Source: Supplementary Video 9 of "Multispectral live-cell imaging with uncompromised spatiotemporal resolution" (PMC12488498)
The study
The authors split emission light onto eight cameras at once and use an iterative algorithm to assign it computationally to individual fluorophores (spectral unmixing). They test this on living cells with several microscopes.

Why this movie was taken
It tests long-term imaging of whole cell volumes on an oblique-plane light-sheet microscope. It shows living human U2OS cells transfected with the ColorfulCell plasmid, which encodes six fluorescent proteins. Display colours, per the on-screen labels: nucleus blue (TagBFP), plasma membrane purple (Cerulean), mitochondria red-orange (mAzamiGreen), Golgi green (Citrine), endoplasmic reticulum (ER) tan (mCherry), peroxisomes pink (iRFP670). These are assigned display colours, not emission colours; overlaps mix. No drug or other treatment is mentioned. One merged panel, apparently a top-down projection of each volume (not stated for this movie). 200 frames, printed clock 0 to 2189 s, so about 11 s apart. The scale bar is unlabelled; its length is not given for this movie.

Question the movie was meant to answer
What happens to the cell, its six labelled compartments and their signals during repeated volumetric imaging over about 36 min?

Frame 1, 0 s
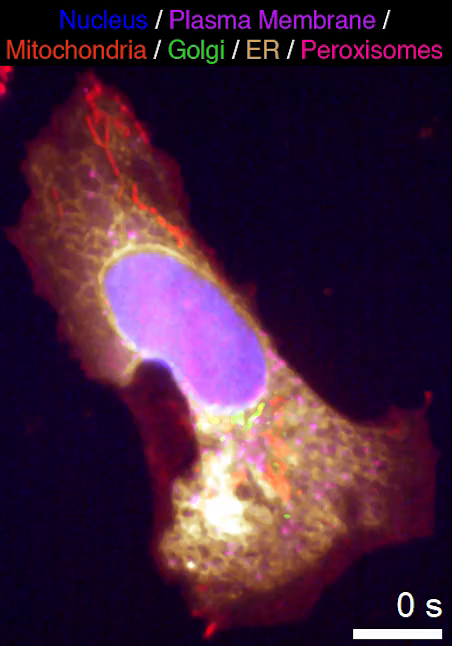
This is a single living U2OS cell, spread and in interphase, with six compartments tagged at once. In such cells the ER, continuous with the nuclear envelope, makes proteins and lipids and passes cargo to the Golgi. Microtubules carry mitochondria and peroxisomes and help spread the ER, while actin drives the thin margin. The experiment asks whether these compartments keep moving and remodelling normally, and keep their signals, under repeated volumetric illumination.

The cell begins intact: TagBFP fills one smooth nucleus, indented on one side, and mCherry outlines its envelope. The ER forms an open network in the arm away from the Golgi. On the Golgi side it is denser and pitted with round gaps, probably vesicles, vacuoles or lipid droplets that exclude it. Its very intense patch there could be stacked ER in thicker cytoplasm or accumulated overexpressed marker. Citrine marks only a few short Golgi elements against the nucleus, so the ribbon looks sparse or only partly labelled. Mitochondria are long tubules in the far arm but clustered beside the Golgi, and peroxisomes are scattered puncta. Thin, ER-poor lamellae extend beyond the organelle-rich cytoplasm and bridge the nuclear indentation; one frame cannot show whether they are advancing.

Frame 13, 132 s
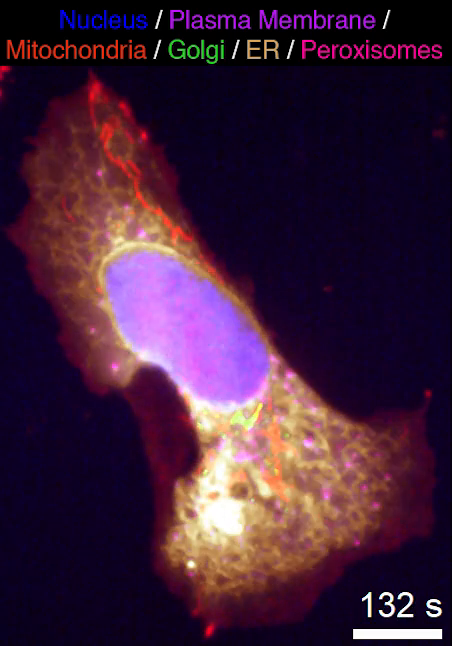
The cell's outline and nucleus hold nearly still while its ER remodels quickly inside them, as expected when tubules keep extending, sliding and fusing into new junctions. On the Golgi side the mesh differs from one time point to the next. ER moves into a marker-poor patch near the lamella within about 22 s, and by 132 s the mCherry network there looks more open and polygonal. Many of the small gaps I called possible vacuoles or droplets are therefore probably just ER meshes, but the larger round gap beside the dense patch persists and is more likely a real organelle. The dense ER patch itself stays put.

In the far arm, mitochondria that looked like separate segments now form a nearly continuous wavy line with a loop near the tip; fusion or simple realignment could explain this. Peroxisomes change position, consistent with cytoskeletal transport and jostling. Two Golgi elements close into a V yet stay by the nucleus. No compartment clearly loses signal.

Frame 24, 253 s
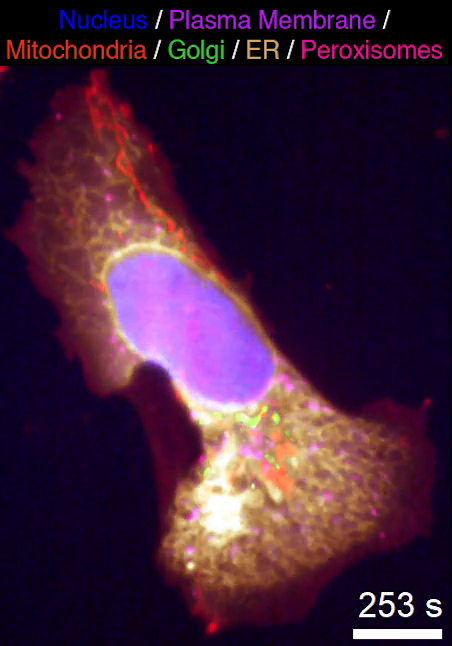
The ER keeps rebuilding within a nearly stationary cell. On the Golgi side, the open polygons of 132 s become elongated strands, then from about 198 s a finer, denser mesh. New junctions subdividing the polygons, or tubules at different depths overlapping in the projection, could produce this, so the earlier opening was a passing state. The dense ER patch stays anchored, while the round ER-free gap beside it persists but looks narrower by 253 s, perhaps as ER moves over it.

The Golgi changes more than before: the V-shaped element remains against the nucleus, but Citrine-positive puncta become more numerous beside the mitochondria. They may be carriers or small Golgi elements moving in, though I cannot see them bud from the V. The neighbouring mitochondria gather into a compact wedge.

In the far arm, the mitochondrial loop collapses by about 198 s into straighter strands lying alongside each other, probably through sliding along the cytoskeleton. Peroxisomes keep changing position, and signals hold.

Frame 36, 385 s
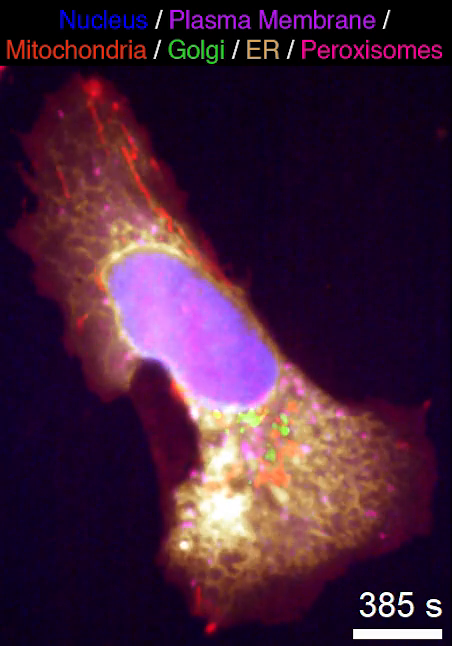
The ER swings part-way back toward an open network: on the Golgi side, the fine mesh of 253 s gives way from about 341 s to somewhat wider polygons bounded by distinct strands. Tubule growth balanced against junction sliding could do this, though tubules shifting in depth could contribute. The dense patch and neighbouring round gap persist, so that gap's narrowing was not progressive closure.

The Golgi elements consolidate. Small Citrine puncta beside the mitochondria give way by 297 s to one larger body, while two elements farther out draw together by 385 s. Clustering or fusion of mini-stacks could explain this; dynein commonly pulls such elements together. The V becomes more compact, and the adjacent mitochondria regroup into two lobes.

In the far arm, the outer lamella pulls back between thin spikes from about 297 s, probably retracting between adhesions. The wavy mitochondria straighten into separate rods, consistent with sliding along microtubules, although fission is possible. The nucleus stays smooth. The arm's ER signal is about 15% weaker than at 0 s, an early sign of fading or thinning there.

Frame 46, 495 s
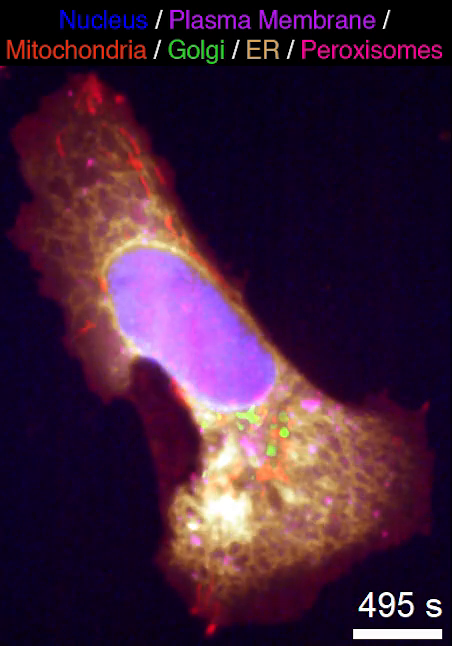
The thin margin of the far arm now advances: by 495 s, its outer flank has filled the spaces between the small spikes seen at 385 s. Actin polymerization, perhaps filling in between filopodia or retraction fibres, probably drives this while the nucleus and the rest of the outline hold nearly still.

Inside that arm, the long mitochondrial line toward the nucleus resolves into shorter, separated rods, and mitochondrial signal covers roughly a quarter less of the arm than at 385 s, while the mitochondria beside the Golgi change much less. Fission, sliding out of the arm, bending in depth or dimming of the marker are all possible. On the Golgi side, the outer Citrine pair becomes one prominent round body by 440 s, a dimmer neighbour still beside it, so clustering or rounding fits better than complete fusion. The V remains against the nucleus.

Near the adjacent cell edge, several peroxisomes line up and by 495 s meet in a larger spot, probably a cluster. A very bright body beside the dense ER shuttles back and forth, possibly a lysosome carrying ER marker. The ER keeps remodelling.

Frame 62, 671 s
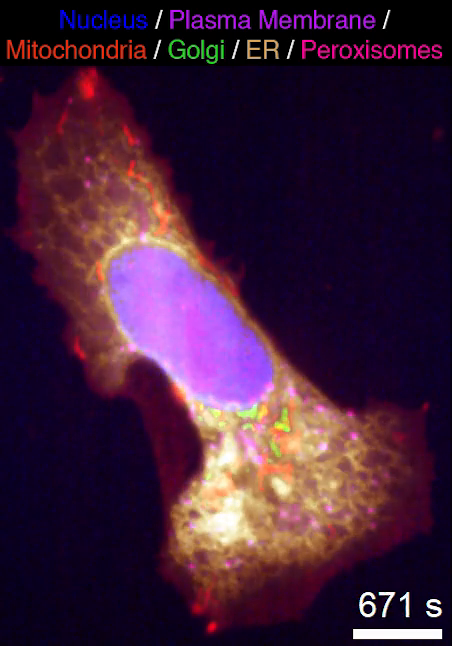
The outer Golgi elements now join into a longer structure. The two Citrine bodies nearest the nucleus draw together by 583 s, form one elongated body by 616 s and take on a branched shape by 671 s, while the element below them lengthens. Mini-stacks are probably being pulled together and linked, though the projection cannot prove their membranes are continuous. The element against the nucleus stays put.

The large peroxisome spot breaks into separate puncta by 528 s, supporting a transient cluster rather than one enlarged organelle. The very bright body keeps shuttling, works inward to the edge of the dense ER patch by 649–660 s, and cannot be told apart from it at 671 s; merging, overlap or a depth change could explain this.

In the far arm, mitochondria align into long strands by 583 s, then shorten and kink, with some gathering nearer the nucleus. The ER there opens into wider polygons. The outer lamella keeps its gain and is at its widest near 671 s, with spikes along its edge, so protrusion has outlasted the previous interval. The nucleus stays smooth and all six labels remain distinguishable.

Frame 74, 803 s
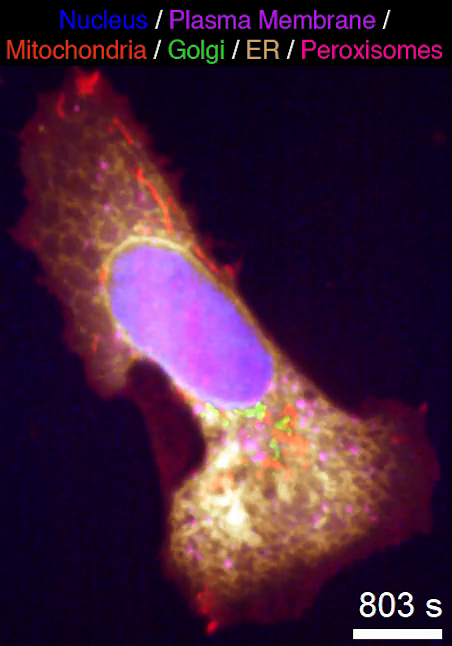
The cell's dense ER store reshapes while the network around it keeps much the same spacing. Strands slide and rejoin on the Golgi side, but the mesh does not tighten there as a whole; in the far arm only the widest polygons near the nucleus close. The dense patch narrows into a lobed shape, and a separate ER-rich body near the mitochondria loses its distinct outline by 803 s. Marker-rich membrane may be spreading into the surrounding network, although movement in depth could look the same.

The Golgi now mostly holds: the outer branched element compacts, then opens slightly by 803 s, with the element below still separate. The earlier gathering therefore stopped short of a single ribbon. Neighbouring mitochondria draw closer around these elements.

In the far arm, kinked mitochondria straighten into a long, smooth strand by 759 s, reversing the earlier shortening; realignment or fusion could explain it. The outer lamella there withdraws from about 700 s, giving back the area it had gained, so actin-driven protrusion was temporary. More peroxisomes become distinct between the nucleus and adjacent cell edge by 781 s. The nucleus and all six labels persist.

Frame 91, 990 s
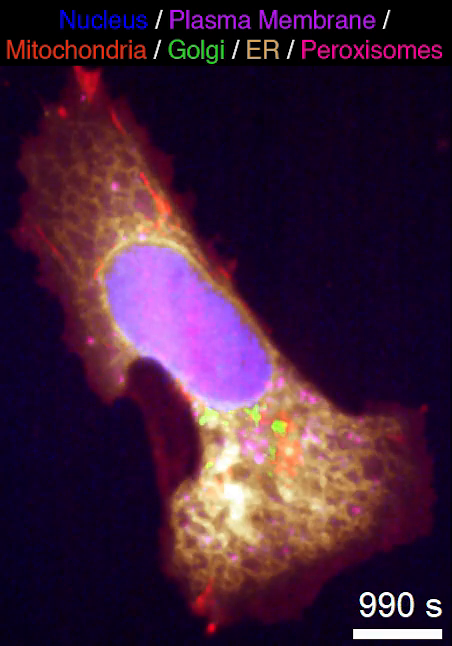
The Golgi's outer branched element condenses: it becomes a wedge by 836 s, looks like an open ring or separate lobes at 902–924 s, then packs into one bright, rounded body by 990 s. The element below shrinks to a thin remnant, so some of its membrane may have joined the compact body, though rotation or a depth change could look the same. Against the nucleus at the concave cell edge, the small Citrine elements give way to a broad one by 990 s; a smaller spot sits farther along that edge from 880 s. Membrane may be gathering there, or brighter ER may have hidden it.

Mitochondria draw into a compact cluster around a pale core, while peroxisomes gather on the other side of the Golgi. Shared microtubule tracks could favour this crowding.

The ER coarsens toward the outer margin by 957–990 s. Its dense patch persists, and the smaller ER-rich body is distinct again from 836 s, so its blurring was not lasting dispersal.

In the far arm, the mitochondrial strand kinks near the nucleus, then straightens, and a thin mitochondrion appears along the opposite flank by 990 s. A small lamella swells out on the nuclear-side flank around 858–900 s, probably by actin assembly.

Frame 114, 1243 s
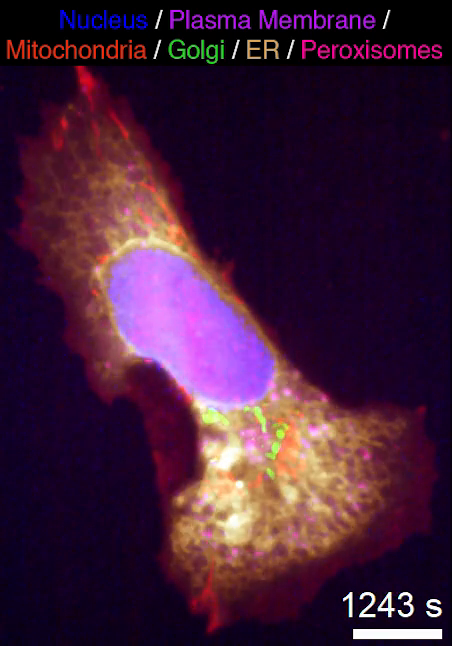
The Golgi loosens from a compact body back into a chain. Its outer element opens into a ring by 1056–1078 s, closes by 1122–1155 s, then reopens as the shrunken element below it enlarges; by 1243 s they line up with a smaller piece beyond, while the middle perinuclear element stretches into a rod. The element at the concave edge goes on enlarging. The earlier condensation was therefore reversible. Cisternae turning in depth or mini-stacks being pulled along microtubules could produce this; true membrane continuity remains unproven.

The ER returns to a finer mesh on the Golgi side. Its elongated dense patch separates into an upper lobe and a rounder store by 1155–1243 s. A very bright body stands out from the upper lobe by 1243 s, beside the mitochondria and the round ER-free gap; it may be the one lost from view at the patch earlier.

In the far arm, the mitochondrial strand lasts until about 1122 s, then resolves into short pieces near the nucleus, while rods become clearer near the tip and the thin mitochondrion on the outer flank moves toward it. Transport with fission or bending could explain this. Peroxisomes stay clustered beside the Golgi, and the nucleus keeps its shape.

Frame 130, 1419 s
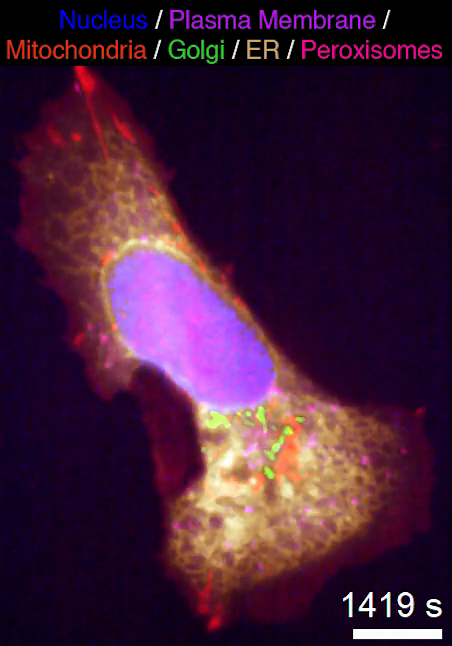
The Golgi now holds its chain while small elements appear around it. From 1331 s, Citrine puncta lie between the two perinuclear elements, and by 1386–1419 s another piece sits beyond the chain's nuclear end. They may be carriers or fragments, but no budding or fusion is resolved. The element at the concave edge is now the largest one against the nucleus. Mitochondria thicken into a continuous-looking band along the chain, while a second group becomes distinct by 1364 s, extending toward the very bright body; gathering or overlap in depth could explain both. That body shifts only slightly and stays distinct, and the peroxisome cluster persists beside the Golgi.

In the far arm, the ER keeps remodelling at about the same mesh spacing, and mitochondria near the nucleus thin to short pieces, with a long, thin strand persisting near the tip. The rounded dense ER patch stays compact through 1408 s and is weaker only at 1419 s, too brief a change to count as dispersal. Peroxisomes become clearer beside the nuclear indentation, perhaps transported there. The nucleus, cell outline and all six labels persist.

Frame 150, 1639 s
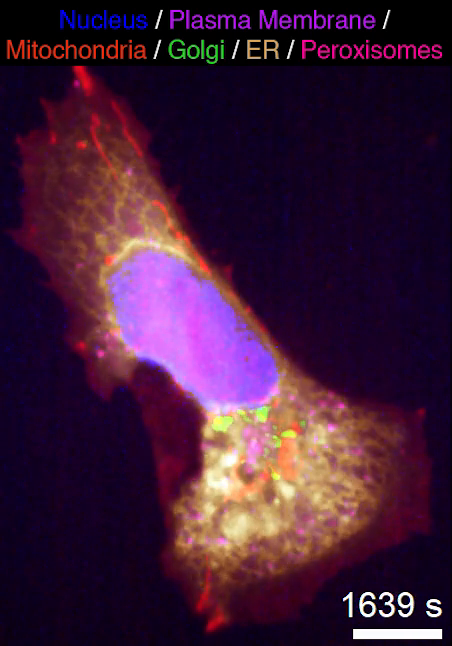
The Golgi chain comes apart again. Its two outer elements merge into a rod by 1496 s, curve into an arch by 1529–1562 s, and by 1639 s leave a short bar, small Citrine puncta and a shrunken element at the far end. Loss of links between mini-stacks could explain this, as could rotation in depth. The perinuclear rod compacts beside the nucleus, so the Golgi is reshaping in place rather than dispersing through the cell.

Next to it, the second mitochondrial group curves around a round ER-free gap by 1606–1639 s, where peroxisome signal also reaches the gap. More peroxisomes become distinct toward the nearby cell edge from 1529 s. The very bright body leaves the mitochondria at 1430–1450 s and moves outward past the smaller ER-rich body, probably along a microtubule; it stays distinct there until it dims at 1617–1639 s. The dense ER patch is strong again at 1430–1441 s, then weakens and divides into several lobes.

In the far arm, short mitochondria near the nucleus give way to a long, looping strand by 1639 s, through realignment or fusion. The outer margin becomes more spiky and scalloped, suggesting slight retraction between adhesions. All six labels remain distinguishable.

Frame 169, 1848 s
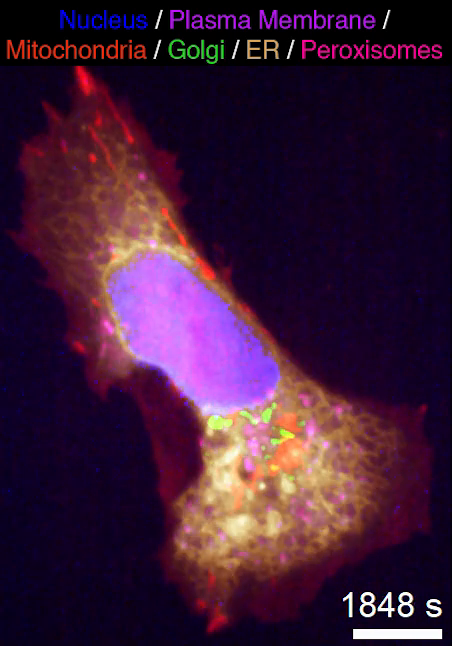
The cell body stays put while its thin margins move in opposite directions. On the nuclear-side flank of the far arm a small lamella spreads outward from about 1672 s, probably driven by actin, while the opposite margin keeps receding and leaves a notch and a spike near the tip. The mitochondrial loop straightens along the protruding edge.

On the Golgi side, ER strands running toward the outer margin stand out by 1782 s, consistent with tubule sliding, but mesh spacing changes little overall, widening in one region and narrowing in others. The dense ER lobes round up by 1782–1815 s, then flatten slightly. The very bright body is distinct again by 1672 s and moves to the mitochondria, away and back more than once, so its dimming at 1639 s was temporary.

The Golgi stays fragmented: the middle perinuclear element opens into a V, and the outer bar lengthens beside scattered puncta. Neighbouring mitochondria swell into a broad mass by 1738–1782 s, then divide into two lobes, more likely regrouping than growth. A prong also extends from the group around the ER-free gap, and a peroxisome sits over that gap through most of the interval. All six labels remain distinguishable.

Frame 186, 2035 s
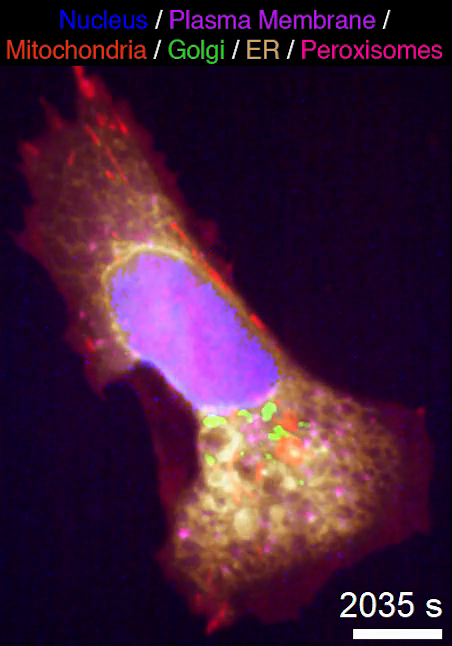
The Golgi partly regroups. The V closes into a compact element by 2002 s, the outer bar thickens and branches, and its scattered puncta thin out. A small Citrine element near the concave edge, seen from 1881 s, persists. The two mitochondrial lobes hold, while the prong beside the older gap thins.

The ER goes on rearranging without opening or closing as a whole: it becomes finer in one part of the Golgi side and stays wide in another. In its thickest region round gaps stand out. The one beneath the Golgi element at the concave edge has been there since 0 s; its outline becomes cleaner by 1903–2035 s, ringed by ER-rich membrane. A vacuole or endosome could exclude the ER this way. The very bright body jumps away toward the dense lobes at 1870 s, returns by 1892 s and then stays beside the mitochondria.

In the far arm, mitochondria shift along the nuclear flank toward the Golgi side, probably along microtubules, and a long strand near the tip breaks up into short pieces by 2035 s. The arm's ER signal weakens and its outer margin keeps receding. Peroxisomes beside the nuclear indentation scatter. The TagBFP edge looks more ragged, but the mCherry rim persists, so unmixing noise is likelier than envelope damage.

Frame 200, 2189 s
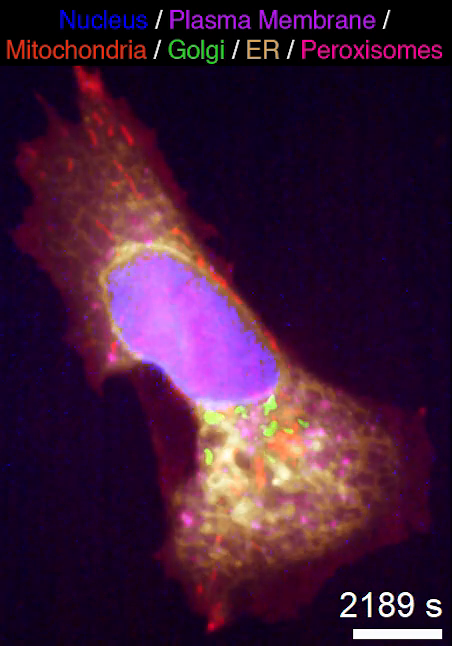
The cell ends the recording still reshaping its organelles. The ER widens toward the outer margin by 2145–2189 s while finer mesh remains nearer the dense lobes, and the rounded patch flattens. ER signal in that outer region falls by nearly a fifth since 2035 s. The gap beneath the Golgi narrows but persists, favouring a vacuole or endosome over passing ER rearrangement.

The perinuclear Golgi element branches again, while the outer bar lengthens by 2112–2134 s, then separates into a compact body and smaller pieces. The element near the concave edge enlarges by 2112 s, perhaps through fusion, rotation or arriving membrane. A mitochondrial rod becomes distinct beside the older ER gap, the very bright body moves to the ER-rich body next to it, and far-arm mitochondria end as shorter rods; fission or bending could explain this.

Across 36 minutes, organelles keep moving without sustained rounding, blebbing or collapse of the networks, arguing against severe phototoxicity. All six labels stay distinguishable, but ER signal in the far arm ends at about 55% of its starting level while the nuclear rim loses under 10%, so bleaching, thinning and display scaling cannot be separated. The TagBFP edge stays ragged within an intact mCherry rim.

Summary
In this interphase U2OS cell, the nucleus and most of the outline stay nearly fixed while organelles rearrange inside. The ER is rebuilt constantly, but neighbouring regions widen and tighten at different times and by only about 10–15%, so this is local turnover rather than a cell-wide cycle. Tubule growth balanced by tension-driven junction sliding would produce it, as in other mammalian cells (PMC11494354). The bright ER patch changes from one compact store (0–385 s) to weaker, scattered lobes (1639–2189 s).

Golgi elements stay near the nucleus but regroup repeatedly: they link by 671 s, condense at 990 s, form a chain by 1243 s and separate by 1639 s. Mitochondria beside them gather and divide; those in the far arm shrink in extent by 495 s, alternate between strands and rods, and end as short rods. Peroxisomes cluster beside the Golgi, probably sharing microtubule tracks. One very bright ER-marker body shuttles over short distances. Thin margins move locally, probably through actin: the arm's outer lamella retracts by 385 s, spreads until about 671 s and then recedes, while the nuclear-side flank protrudes near 880 s and again from 1672 s. Motors and cytoskeleton were not labelled.

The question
The movie answers partly. The cell stays spread and all six compartments remain distinguishable for 36 minutes (compare 0, 990 and 2189 s), with repeated remodelling rather than arrest. The absence of blebbing or sustained rounding argues against severe phototoxicity. Milder stress remains possible: far-arm mitochondria are short rods by 2189 s and the arm's outer margin has drawn back. There is no unilluminated control.

Signals are not all stable. ER signal in the far arm falls steadily to about 55% of its start and at the opposite corner to about 35%, yet the nuclear rim loses under 10%; bleaching, thinner peripheral ER and nonlinear display could all contribute. The TagBFP edge grows ragged gradually from about 1200 s, probably from noisier unmixing. That fits the authors' shorter light-sheet movie of the same six compartments, where displayed nuclear signal falls by about half in 441 s and peroxisome signal by more, with ER and mitochondria better kept. In their spinning-disk movie the mitochondrial marker fades to about 30% within 16 volumes, so marker loss may also shorten mitochondria here.

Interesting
1. The area of Citrine-positive Golgi grows roughly three- to fivefold, mostly between 803 and 1419 s and largely at the concave edge beside the nucleus. Golgi membrane or marker may be accumulating, buried elements may have rotated into view, or the fading bright ER may have unmasked them. Confidence in the change is high, in its cause low. Measure unmixed Citrine volume and total intensity in 3D, with an endogenous Golgi marker; photobleach the Golgi to test membrane continuity and marker arrival.

2. The dense ER patch disperses around two round ER-free gaps that were there from 0 s and last to the end, with mitochondria curved around one at 1639 s and a peroxisome over it. Overexpressed marker may have stacked the ER, then loosened; such stacks are dynamic and reversible in plant cells (PMC8430881). The gaps may be vacuoles or endosomes. Confidence is moderate for the dispersal, high for the gaps' persistence, low for identity. Use a low-expression ER tag, endolysosomal and lipid-droplet dyes, and correlative electron microscopy.

3. Signal displayed as mitochondria marks spikes at the arm tip and opposite corner throughout, and spots outside the cell at 0 s. It could be membrane-rich retraction fibres, adhesion sites or debris misassigned by unmixing, rather than mitochondria. Confidence is moderate. Test with single-label cells, MitoTracker and paxillin.

